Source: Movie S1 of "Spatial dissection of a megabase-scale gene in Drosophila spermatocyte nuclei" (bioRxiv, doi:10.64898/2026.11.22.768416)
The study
The authors examine how nascent RNA is arranged in Drosophila spermatocyte nuclei during transcription of giant Y-linked fertility genes such as kl-3, which form large chromatin loops (Y-loops), and test the role of the RNA-binding protein Smooth (Sm), previously implicated in Y-loop localization.

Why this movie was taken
It is a photobleaching (FRAP) experiment on a live mid-stage spermatocyte in a dissected adult testis expressing GFP-tagged Smooth (Sm-GFP; the only channel, shown in grey, brighter where there is more Sm-GFP). No other treatment is stated. The figure legend says that half of the nucleoplasm was bleached with the laser; the region is not marked in the two frames seen. The caption says the movie covers before, immediately after and later after bleaching; which frame is the bleach is not known to us. Single confocal plane, one panel. The printed clock runs from 0 to 29 sec over 30 frames, about 1 s apart (the methods state 2 s intervals over 60 s). Scale bar 10 µm.

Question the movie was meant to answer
How does Sm-GFP fluorescence in the bleached and unbleached parts of the nucleus behave over time after photobleaching?

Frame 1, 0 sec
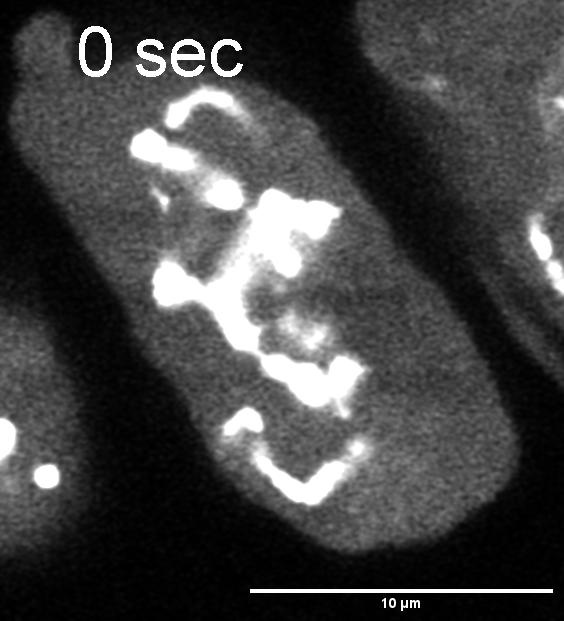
This is the nucleus of a primary spermatocyte, a cell in a long growth phase before meiosis that transcribes giant Y-linked genes such as kl-3. Each active gene unfolds as a Y-loop, a chromatin axis carrying many polymerases whose very long nascent transcripts are packed with RNA-binding proteins. Smooth, the fly hnRNP-L protein [PMC5694756], probably joins the loops largely by binding that RNA, although one channel cannot separate RNA from chromatin.

Sm-GFP exists here in two pools. Most conspicuously, it is concentrated in thick, branching and curved strands through the nuclear interior, the likely Y-loop material; gaps between strands may simply be where loops leave the confocal plane. A much dimmer pool fills the surrounding nucleoplasm out to a sharp boundary with the nearly dark cytoplasm, so Smooth is overwhelmingly nuclear. Neighbouring nuclei also combine a dim pool, of similar brightness, with concentrated Smooth, which in one of them includes a compact round body.

Bleaching half the nucleoplasm will ask whether Smooth moves freely between the halves and whether loop-bound Smooth exchanges with that pool. Free protein should mix within seconds; tightly bound protein would stay put. At present the dim pool is similar at both ends of the nucleus, with no bleached half apparent, consistent with a pre-bleach state. The strands are at the display limit across most of their width, so their true starting level, and any modest change in bound Smooth, is hidden.

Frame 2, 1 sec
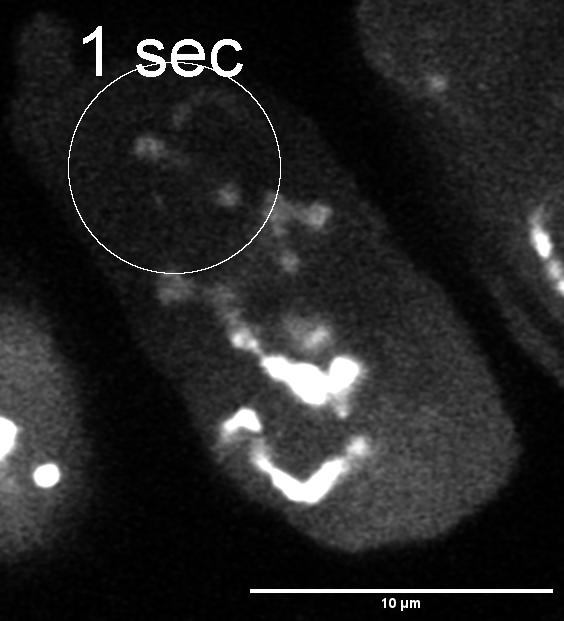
The laser has switched off most GFP on Smooth in one end of the nucleus, so this is the first post-bleach state. The nucleoplasmic pool there falls to about a quarter of its starting brightness. Smooth itself has probably stayed put on the strands: faint remnants persist at the same sites within the circled region, about 7 µm across, so the Y-loop material has been darkened rather than dismantled.

The darkening reaches beyond the circle. Central strands up to about 2 µm outside it lose most of their signal, and the nucleoplasm grades up to about three quarters of its starting level at the far end, with no sharp edge. The far-end strands stay at the display limit but are narrower. Spread of the bleaching light and free Smooth mixing during the pulse could both produce this gradient, and one post-bleach frame cannot separate them.

The neighbouring nucleus with the round body keeps its brightness, which rules out a general loss of signal. The elongated nucleus lying alongside does not: its pool falls by about half, and most on the side facing away from the circle. The laser probably struck that nucleus too, so it is not an unbleached control. Recovery has yet to be seen in either pool.

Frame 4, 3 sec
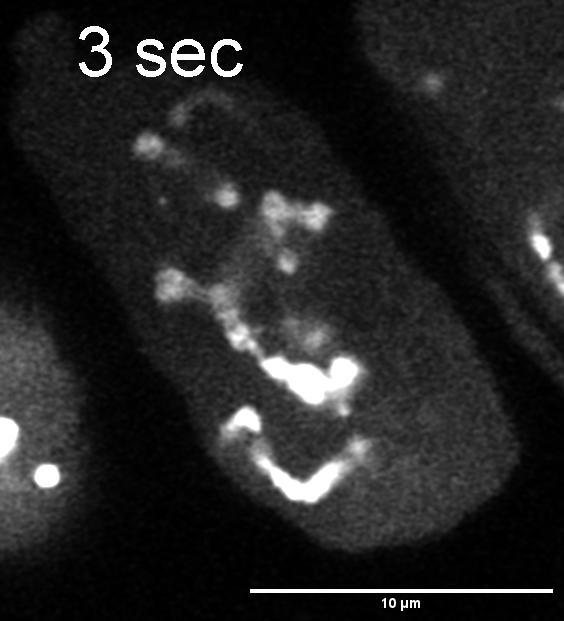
Smooth on the Y-loop material is turning over within seconds: the bleached strands regain signal at their original sites, so fluorescent Smooth is probably replacing darkened molecules on a scaffold that stays in place. The gain is clear after the first second and continues more modestly into the next, in clumps at the circle's edge and inside it alike. Only the thin arc at the bleached pole, farthest from the supply, has gained little. All remain far below their pre-bleach brightness.

The free pool is mixing too: the bleached nucleoplasm brightens slightly while the far end dims, flattening the gradient. Imaging bleaching cannot explain that dimming, because the unbleached neighbour holds its brightness. Unbleached strands at the far end also begin to lose width, as they would if their Smooth is leaving for the shared pool.

Reversible GFP dark states can mimic recovery [PMC4169462], but the middle of the bleached neighbouring nucleus does not brighten, so they probably add little here.

Such rapid exchange means that swapping with bleached Smooth, as well as stray light, may have darkened strands outside the circle earlier.

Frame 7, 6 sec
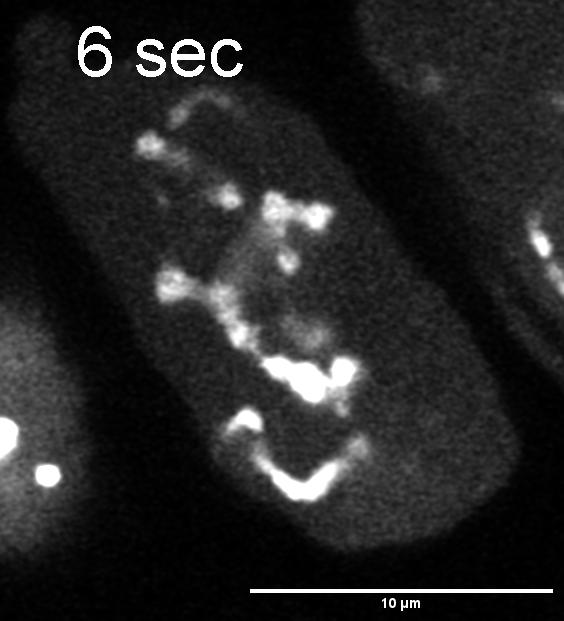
Fluorescent Smooth keeps loading onto the bleached Y-loop material, now visibly including the deepest strands. The clumps continue to brighten in small, steady steps and have made roughly a further quarter of their starting-to-late gain. The thin arc at the far bleached pole, barely above the nucleoplasm at 3 sec, now stands out as a continuous strand. Because each strand refills in place, the scaffold, probably nascent RNA on the loops, seems to persist while its Smooth molecules swap.

The free pool is evening out but is not yet even: relative to its starting level, the unbleached end is still about one and a half times as bright as the bleached end. Diffusion along the nucleus is therefore still part of what sets the pace of strand recovery. Bleached Smooth must also unbind before a fluorescent molecule can take its site, and repeated binding along the strands would slow the supply further; the two limits cannot be separated here.

Unbleached strands become thinner in their saturated parts, as expected if they give up fluorescent Smooth and take in bleached copies. The unbleached neighbour does not fade, so imaging bleaching is an unlikely cause, although saturation prevents measuring the full loss.

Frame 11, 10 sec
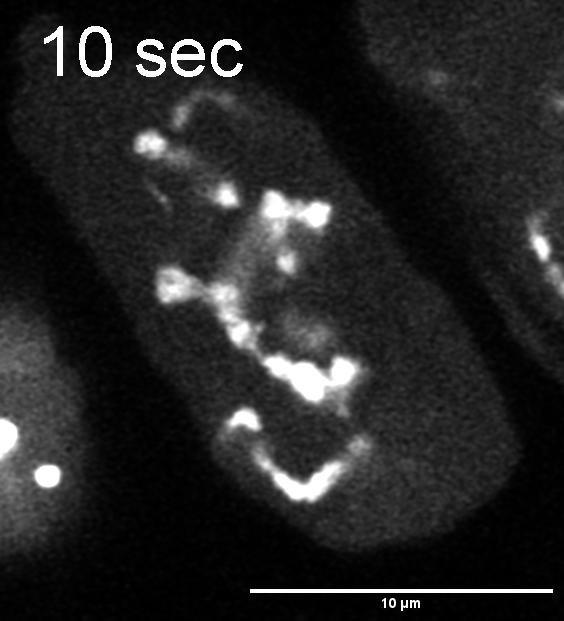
Smooth exchange on the Y-loop material continues but has slowed. The bleached clumps gain clearly over these four seconds, the deep clump most, while the thin arc at the bleached pole rises only slightly. The free pool in the bleached end has levelled off, but the far end is still dimming and remains about a quarter brighter relative to its starting level. Supply is therefore becoming less limiting, and release of darkened Smooth from its sites, or slow passage through a dense strand, probably accounts for more of the remaining delay.

The far-end V-shaped strand, by contrast, loses about a quarter of its saturated area. Bleached strands gaining while an unbleached one fades fits a shared, exchanging pool of Smooth, and the steady brightness of the unbleached neighbour argues against imaging bleaching as the cause. Because the pulse destroyed part of the nucleus's fluorescent Smooth, even complete exchange would level off below the starting brightness; a shortfall alone would not prove a fixed fraction.

A fine filament in the bleached half alternates between dot and streak, so it is probably a thin strand shifting through the focal plane rather than new assembly.

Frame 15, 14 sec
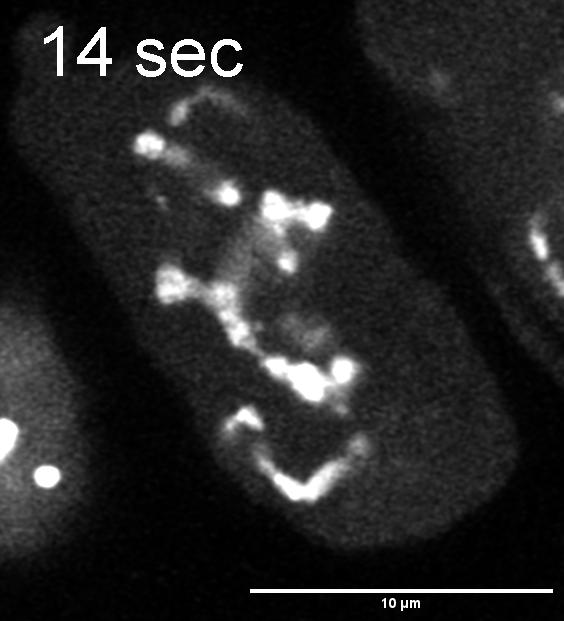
Smooth exchange on the bleached clumps is nearing a balance: they keep their shapes and add only a last few per cent over these four seconds, close to frame-to-frame flicker. The thin arc at the bleached pole has not caught up and still rises slowly. The free pool is now nearly even, with the far end only about a tenth brighter relative to its starting level.

The unbleached strands keep draining: the far-end V loses more than a quarter of its remaining saturated area, and the thick far-end strand and the small hook shrink too. They trail the pool around them, as expected if fluorescent Smooth leaves its binding sites more slowly than free Smooth mixes. The two halves are therefore converging. Imaging bleaching is unlikely to drive this, because the unbleached neighbour's nucleoplasm and round body stay steady. The hook also changes outline, so some of its loss may be movement through the focal plane.

A slower-exchanging fraction of Smooth could remain bound; the levelling of the clumps cannot exclude it.

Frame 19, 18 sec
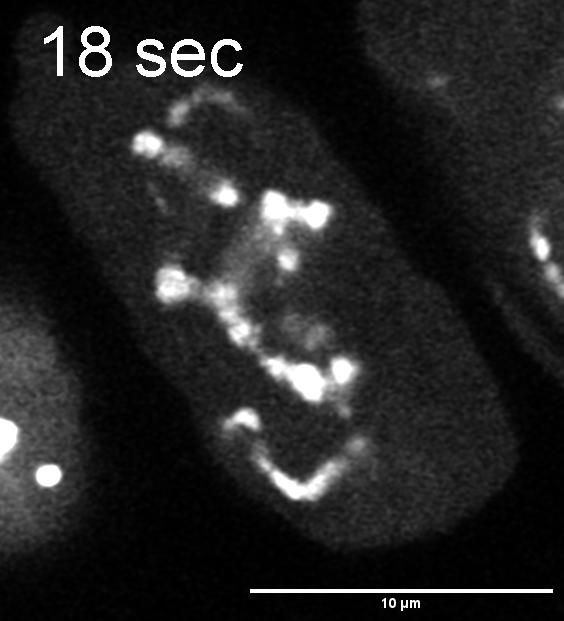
Smooth on the bleached clumps has essentially reached a steady level, but the nucleus as a whole has not. The clumps show little net gain beyond flicker over these four seconds, and the free pool is now even from end to end. The thin arc at the bleached pole is still brightening, so its Smooth refills more slowly than that in the clumps.

The unbleached strands are still losing fluorescent Smooth. The far-end V gives up about another quarter of its saturated area, and the thick far-end strand shrinks by about a sixth. Both hold their positions, and the unbleached neighbour does not fade, so continued exchange of bright for dark molecules is the likelier explanation. Because the free pool around them is already even, this remaining loss is probably set by how slowly Smooth leaves these strands. The clumps may still be swapping too; once bright and dark copies are mixed, arrivals and departures cancel and the turnover becomes invisible.

The central chain joining the two halves also dims. The strands otherwise keep their shape and place, so the scaffold they mark outlasts the seconds-scale residence of much of its Smooth.

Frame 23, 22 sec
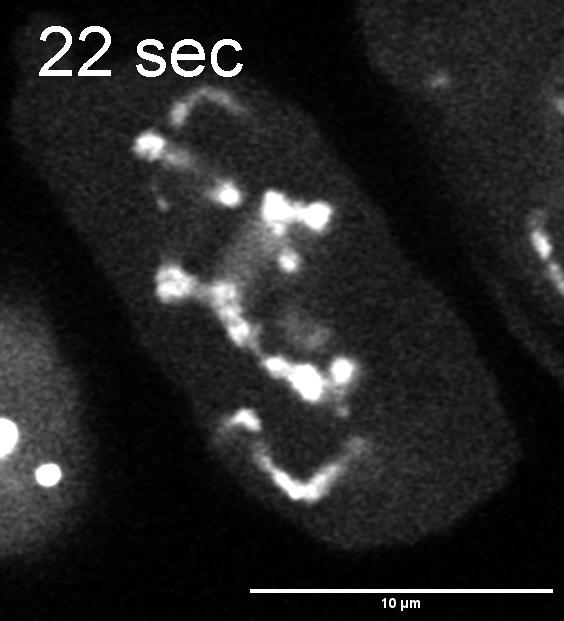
Smooth on the bleached clumps stays at its plateau, with no clear change beyond flicker over these four seconds, and the free pool remains even from end to end. Most of the clumps' recovery was therefore completed in roughly the first ten seconds after the bleach, with a small tail after that. The polar arc is the exception: it edges up again.

The slow refilling of the arc suggests that its position at the pole, farthest from the supply, or a longer stay of Smooth on that strand, delays it. Its lower brightness, by contrast, probably means a thinner or partly out-of-focus strand, although a tightly bound, still-dark fraction cannot be excluded.

The unbleached strands lose a little more. The far-end V gives up about a sixth of its remaining saturated area and the thick strand shrinks slightly, so exchange between the halves is not quite finished. The unbleached neighbour remains steady. The fine filament still comes and goes without growing.

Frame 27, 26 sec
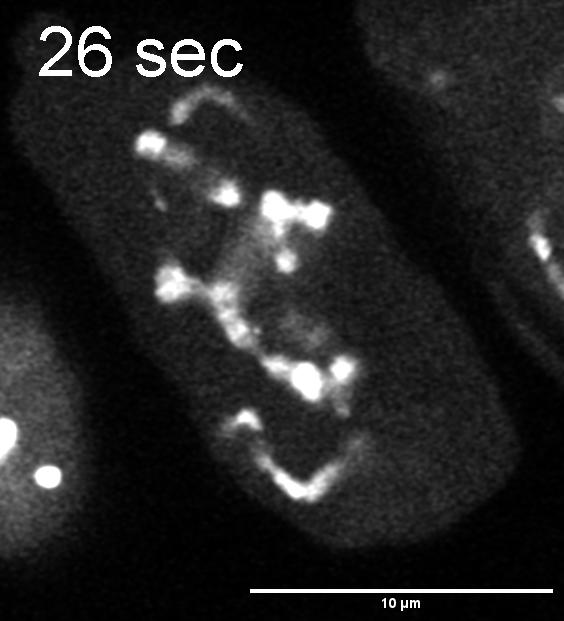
Smooth on the bleached strands holds its plateau, with no net change over these four seconds. The cores of the thickest clumps near the edge of the bleached half are at the display limit, so a slow further gain there could go unseen. The polar arc and the hazy link between the two smaller bleached clumps are well below saturation, though, and they do not rise either; the arc has now levelled off too, which makes the plateau more convincing.

The strands remain far brighter than the even nucleoplasmic pool around them. If Smooth is still swapping, this lasting contrast means that the binding sites, probably on nascent RNA, are refilled about as fast as they empty. The loops would then hold a stable local concentration of Smooth without holding on to individual molecules.

The unbleached far-end strands still fade slowly: the V and its tip dim, and the thick strand's saturated core contracts. The unbleached neighbour stays steady, so a slowly exchanging part of the bound Smooth is the likelier source, with small focus shifts a lesser possibility.

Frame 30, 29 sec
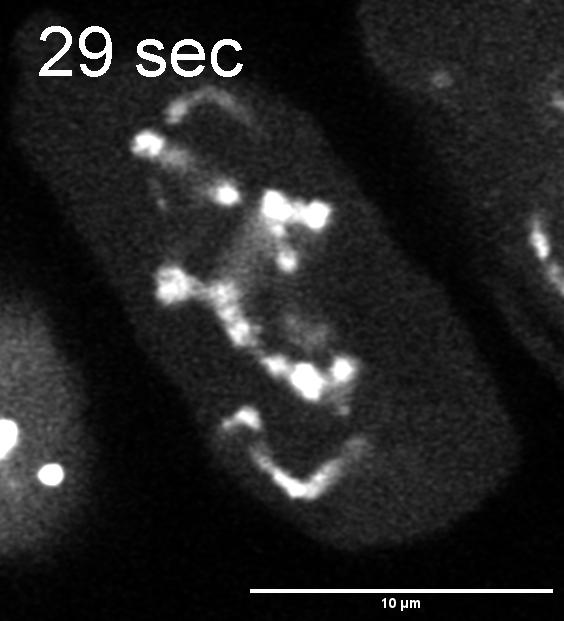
Smooth ends the movie with the bleached clumps and polar arc on a plateau and the free pool even from end to end, at a little under two fifths of its starting brightness in both ends. That shared level shows that the pool has mixed fully and that the pulse removed most of its fluorescence. The far-end V is marginally smaller again. A round body in the unbleached neighbour also shrinks slightly in the last two frames, so a small focus change may contribute. The filament is again a faint streak.

Taken together, the bleached strands refilled in place while the free pool evened out and unbleached strands lost signal for most of the movie. Much of the Smooth on the Y-loop material is therefore mobile and probably swaps through a shared nucleoplasmic pool, while the scaffold keeps its form. The bleached clumps half-refilled in about 3 to 4 sec on the printed clock, and the unbleached strands drained more slowly. The exchanging fraction cannot be measured, because saturation hides the starting strand brightness. If the 2 s interval in the methods is right, exchange is about twofold slower than the clock implies. The movie shows Smooth's mobility, not whether the loops need Smooth to keep their arrangement.

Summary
Smooth is an RNA-binding protein concentrated on strands that are probably Y-loops carrying nascent transcripts, with a dimmer pool in the surrounding nucleoplasm. At 0 sec both pools are bright throughout the spermatocyte nucleus. By 1 sec the laser has darkened most Sm-GFP in one end and, less strongly, in central strands beyond the target; the free pool is at about a quarter of its starting level there and three quarters at the far end.

From 1 to about 10 sec, the bleached strands regain signal at their original sites, with clumps half-refilled in about 3 to 4 sec, while the far-end nucleoplasm dims. The free pool is nearly even by about 14 sec and even by 18 sec. The clumps level off by about 14 sec and the thin polar arc only by about 22 sec. The unbleached strands drain more slowly and keep fading, ever more gently, to near the end.

The simplest reading is that Smooth diffuses through the nucleoplasm, binds the loops for seconds and is replaced, while the scaffold persists. If frames were really 2 s apart, as the methods state, these times roughly double.

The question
After bleaching, Sm-GFP recovers partially in the bleached half and declines in the unbleached half, so the two converge. Frames 1 to 10 sec show most of the recovery and nucleoplasmic evening; frames 14 to 29 sec show the bleached clumps on a plateau while the far-end strands still lose signal. The free pool ends at just under two fifths of its starting brightness in both ends. Recovery in place supports mobile, exchanging Smooth.

The movie answers the question clearly in direction but only partly in amount. Display saturation hides the starting strand intensity and some far-end loss. The neighbouring nucleus that escaped the laser stays steady, so imaging bleaching contributes little to the decline. The pulse removed most of the free fluorescence, so incomplete recovery does not by itself demonstrate an immobile fraction.

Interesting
1. Strands trail the pool beside them: slightly for bleached clumps, more for the polar arc and the unbleached strands. Release from binding sites may therefore add to the time set by diffusion. Confidence is moderate, because the pool itself is still mixing during most of the recovery. Unsaturated FRAP with different bleach sizes, or single-molecule tracking, would separate binding from diffusion; RNA-binding mutants would test what holds Smooth.

2. Strands end at different levels: compact clumps approach saturation and the polar arc stays dimmer and fills later. A diffuse central patch beside the unbleached strands fades steadily after the pulse, as those strands do. Smooth could bind differently along loops, but thickness, focus, distance and bleach dose are simpler explanations. Confidence is low. Volumetric FRAP normalised to pre-bleach intensity, followed by RNA FISH for different gene regions, would test this.

3. The elongated neighbouring nucleus seems to have been bleached too. It loses about half its pool by 1 sec, most on the side away from the circle; a strand on that side then brightens while another strand fades. It looks like an unplanned repeat of the experiment, and its mid-nucleus pool shows no rise, which argues against reversible dark states. I am confident of the loss, less so of its cause; the acquisition record would show whether a second region was targeted.

4. Another neighbour has a compact round Sm-GFP body. Its nucleoplasm looks brighter only after the other nuclei are bleached. The body could be a loop cut in cross-section or a different kind of body; Z-stacks and FRAP of the body would discriminate.

